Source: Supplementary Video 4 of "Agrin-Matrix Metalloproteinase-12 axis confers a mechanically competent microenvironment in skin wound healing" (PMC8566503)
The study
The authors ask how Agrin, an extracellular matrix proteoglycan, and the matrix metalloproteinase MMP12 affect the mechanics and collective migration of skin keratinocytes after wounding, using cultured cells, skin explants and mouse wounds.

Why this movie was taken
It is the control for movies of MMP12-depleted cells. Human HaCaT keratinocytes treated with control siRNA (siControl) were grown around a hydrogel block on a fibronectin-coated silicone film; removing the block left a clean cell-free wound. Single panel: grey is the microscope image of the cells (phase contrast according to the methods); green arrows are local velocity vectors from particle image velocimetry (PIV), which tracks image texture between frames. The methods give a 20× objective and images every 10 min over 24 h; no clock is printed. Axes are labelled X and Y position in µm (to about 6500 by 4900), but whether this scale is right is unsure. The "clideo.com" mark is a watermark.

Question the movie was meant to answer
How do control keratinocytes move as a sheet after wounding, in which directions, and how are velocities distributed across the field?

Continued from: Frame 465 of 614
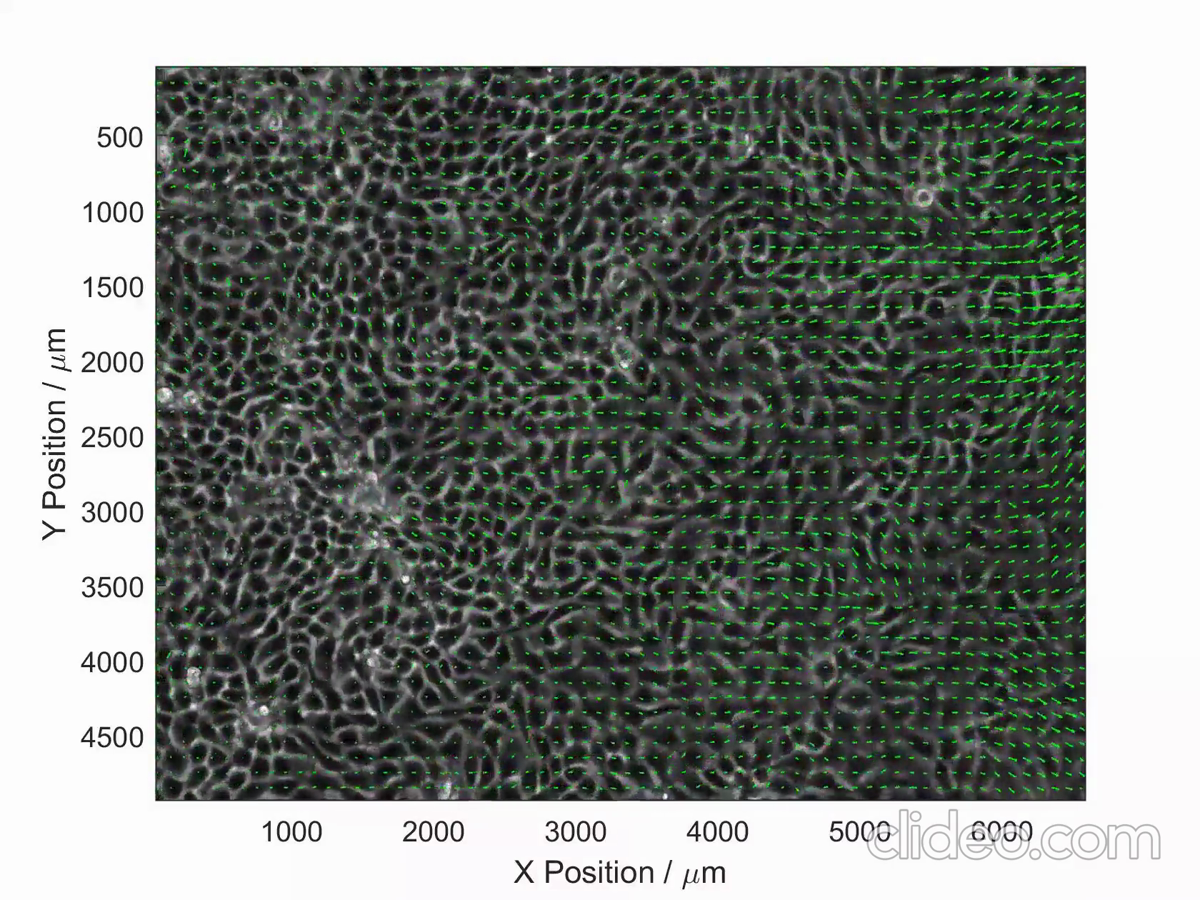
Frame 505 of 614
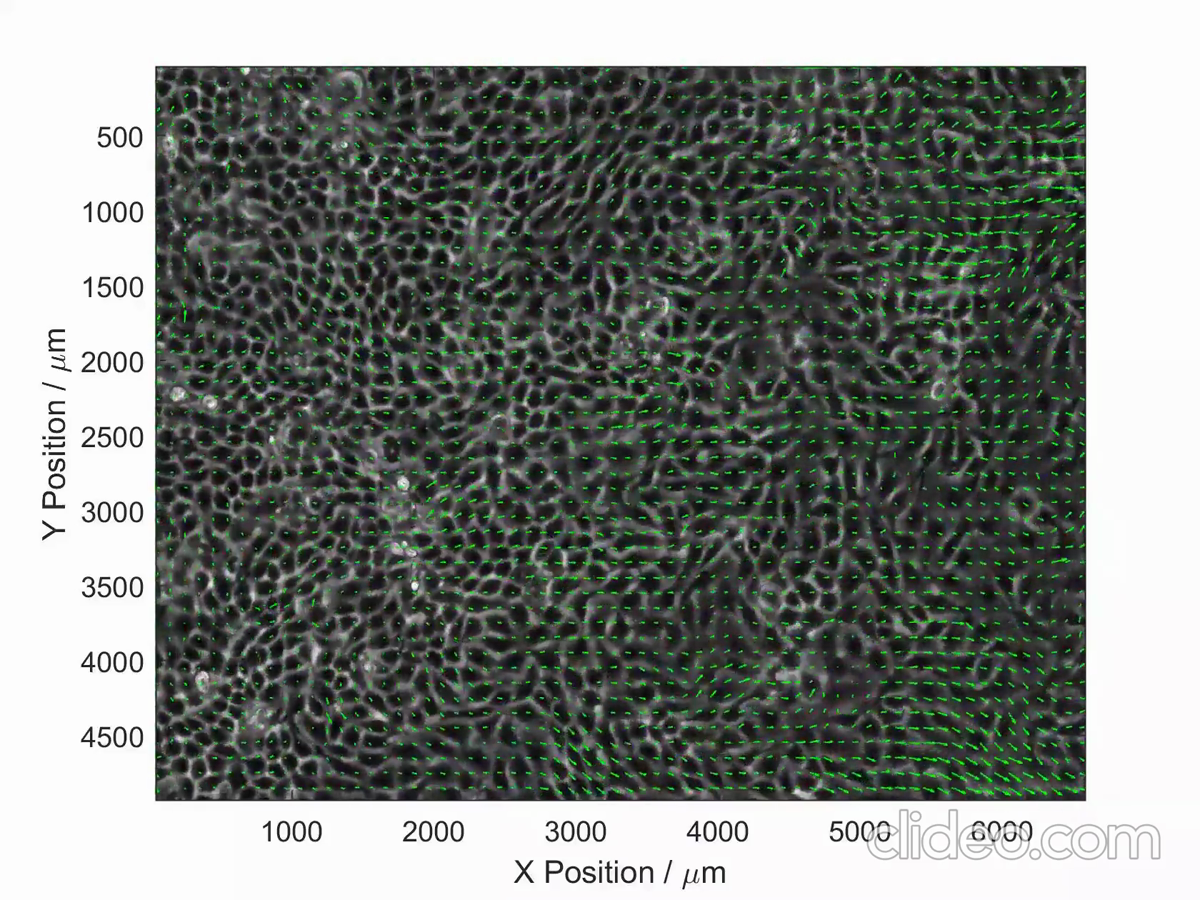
The packed sheet still surges, but now splits its flow into two outward streams. Forward cells first strengthen into a broad gap-directed surge. The middle then breaks up, with vectors briefly converging and turning partly along the former edge. The upper rows keep streaming outward, while a final lower stream angles away from them. Between these diverging streams, cells look flatter and vectors are short, and a bright cell there barely moves. Neighbour steering or pull toward different stretches of edge could divide the sheet this way; the front is out of view, so this cannot be tested.

In the lower-middle rear, the bright cluster shrinks to a few compact bodies and the rosette relaxes into ordinary polygonal cells without leaving a hole. This strengthens extrusion over lasting pile-up, though the bodies remain and shift less than one cell width. Compact cells extend farther forward, again beyond their travel. Several cells round up briefly among them, probably for mitosis, but no daughters are traced.

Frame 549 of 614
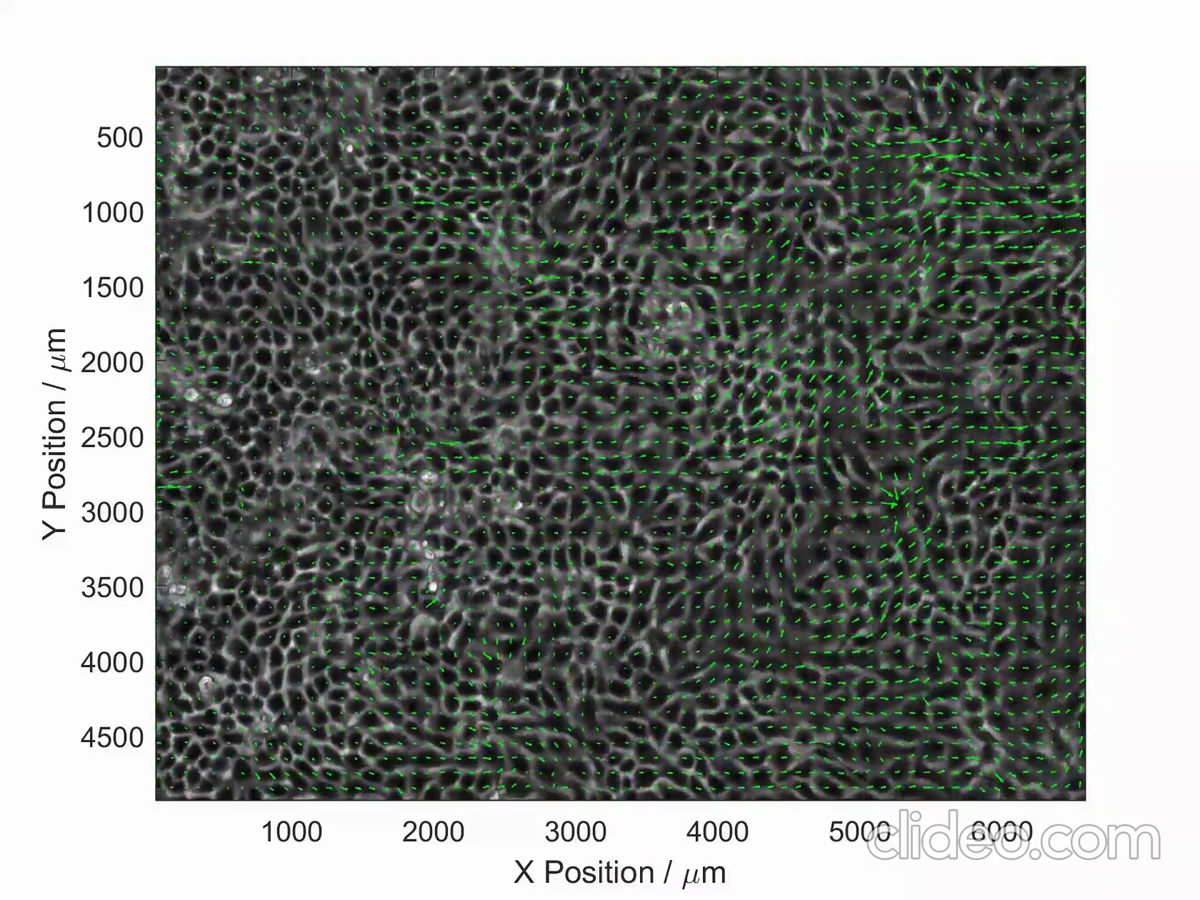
The forward keratinocytes let their two diverging streams fade and reform as smaller, shifting groups. The upper stream first surges straight toward the gap, then turns oblique; meanwhile lower rows regain a gap-directed flow, and both weaken. By the end, an upper stream remains and a new oblique stream crosses the middle, so direction is again being reset locally, probably by neighbour steering. A tight star of vectors nearby could mark one cell rounding or contracting, or a tracking error.

Packing is also reversible in places. A rounded cluster in the lower forward sheet flattens early, while another forms in the middle and broadens into a compact patch, where local convergence or division could crowd cells. The forward bright cell advances about two cell widths and dims.

Behind the middle, bright bodies gather within a ring of curved neighbours, a second probable extrusion or piling-up site. The older rear bodies persist and drift about one cell width, so the packed rear creeps rather than being fully jammed.

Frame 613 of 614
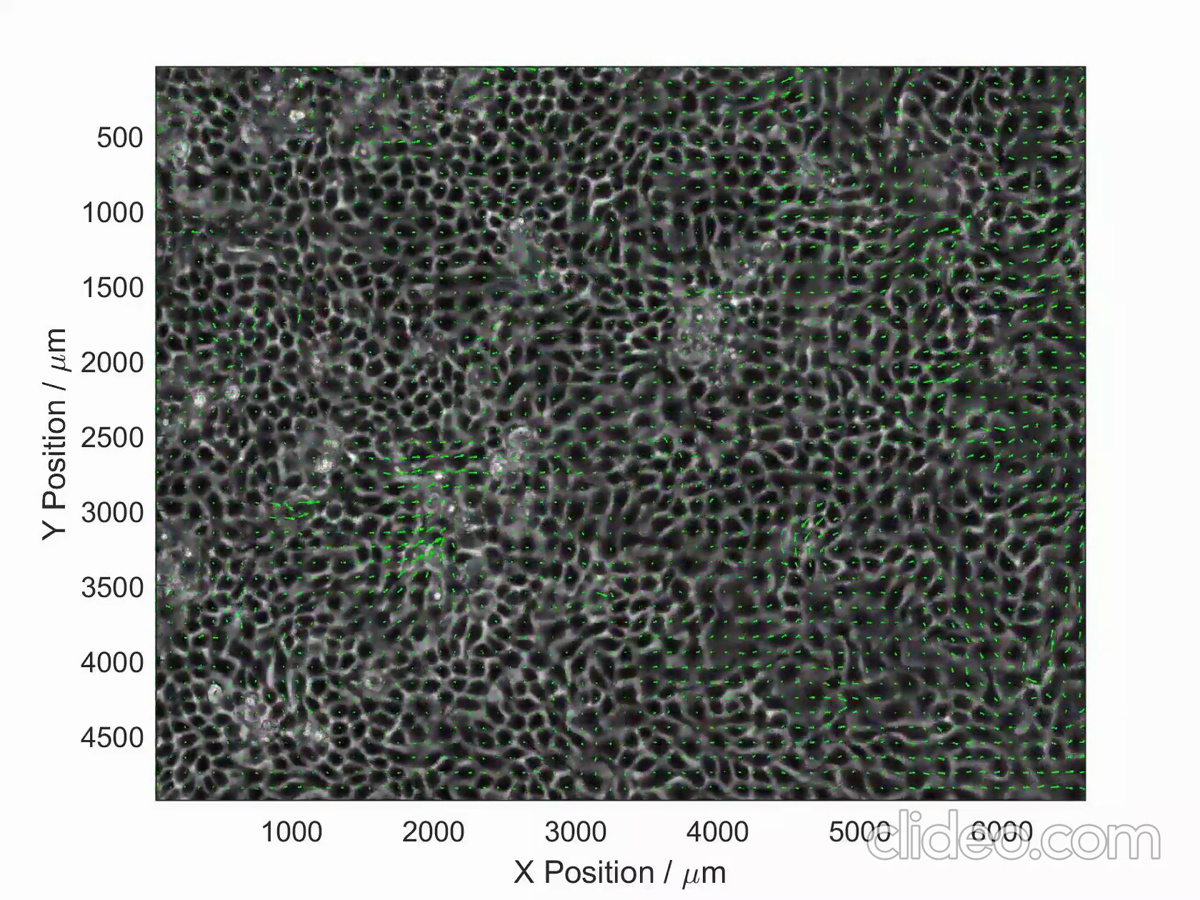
The keratinocytes end as a packed, closed sheet whose collective movement has almost died down. Forward cells slow steadily to about a fifth of their starting pace and gain only about one cell width, while the rear is nearly still. Their headings still shift: the upper stream swings oblique, a patch below runs along the former edge, and the last movement is a weak outward creep. The apparent return of longer vectors in between is not matched by faster cells. Compact cells now reach nearly the whole visible sheet, apart from a flatter lower forward patch. Crowding probably limits crawling, as in jamming epithelia; depleted growth factors or nutrients could also contribute.

Around the bright cluster in its ring of neighbours, cells draw inward for a time while most of the sheet does not, as expected if neighbours close beneath cells being squeezed out. The cluster drifts one to two cell widths and spreads into a granular patch, and similar patches multiply across the rear. These could be extruded or dying cells fragmenting on top of the sheet, or early stratification; no holes open. Short-lived vector bursts at the rear bright bodies may be local rearrangement or mistracking, not collective migration.

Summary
Control HaCaT keratinocytes close space as a cohesive sheet whose followers crawl along with the edge cells, probably coupled through junctions. Elapsed time is uncertain. The file repeats images and holds one still over frames 23–49, leaving roughly 245 distinct images: about 41 h at 10 min each, or about 6 min each if the movie spans 24 h. The first frames are unreliable because focus or stage shifted. From frame 23, headings aligned toward the wound, and by frame 101 edge and followers advanced as one broad sheet. By frame 277 the middle front had gained roughly twenty cell widths without breaking. Its rim moved in bursts, two to three times faster than between them, and leadership passed between stretches of edge; the sheet as a whole varied much less. The front left view by about frame 367. Flow then shifted between groups while compact cells spread forward from the rear. Average speed fell from about frame 320 onward, and by frame 613 nearly the whole visible sheet was packed and almost still, with granular patches over the rear. Crowding probably limited crawling, but force was not measured.

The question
The movie answers this partly. Direction is clear: cells move mainly into the wound, with temporary oblique, edge-parallel or diverging streams (frames 23, 101, 179, 249, 393, 505). Fast movement reaches many rows deep and is patchy: it covers the whole visible sheet at frame 101, mainly the middle and forward rows at frame 277, and forward patches at frame 393, then weakens almost everywhere by frame 613. Arrow length cannot be compared between frames: at frame 53 the arrows nearly vanish while cells move normally, as if each image were scaled separately. Absolute speeds are unreliable too: neighbouring cells would lie about 130–160 µm apart on the printed axes, so the scale is probably about tenfold too large. Frames 1–3, vectors over bare film and late bursts at bright bodies should be excluded.

The companion control (video 1) also sweeps across the field and ends packed. In the MMP12-depleted movie (video 5) the edge gains at most about 450 axis units over about 61 images, against roughly 2200–2700 for the middle and upper front here over a similar number. That suggests slower advance without MMP12, but these are single movies whose image intervals are not confirmed.

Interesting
First, fast flow passed between groups, and around frames 247–273 it travelled from deep followers to the front much faster than the cells moved. In another cultured epithelium velocity waves run back from the front [PMC5990758]. This could reflect waves of contact-guided crawling rather than towing by leaders. The relay is moderately certain, its mechanism is not. ERK reporters with traction microscopy, plus MEK inhibition or E-cadherin depletion, could test it.

Second, the sheet packed by gaining cells. Between frames 277 and 613 countable bodies in the rear and middle rose by about half, while the motion there was drawing the sheet out by about a quarter, so inflow and pile-up cannot explain it. Division is the likely source, and neighbouring cells divided together (frames 249–261). The increase is fairly certain, jamming is not. Nuclear tracking with proliferation blocked would test whether division slows the sheet.

Third, neighbours formed rosettes or rings around bright bodies and drew inward (frames 417–441 and 545–581), and granular patches later multiplied. This probably shows extrusion of dying or crowded cells, though early stratification remains possible. The patches are clear, their identity is moderately uncertain. Caspase and membrane reporters with z-stacks, keratin 10 staining, and caspase or Rho-kinase inhibition could distinguish these.

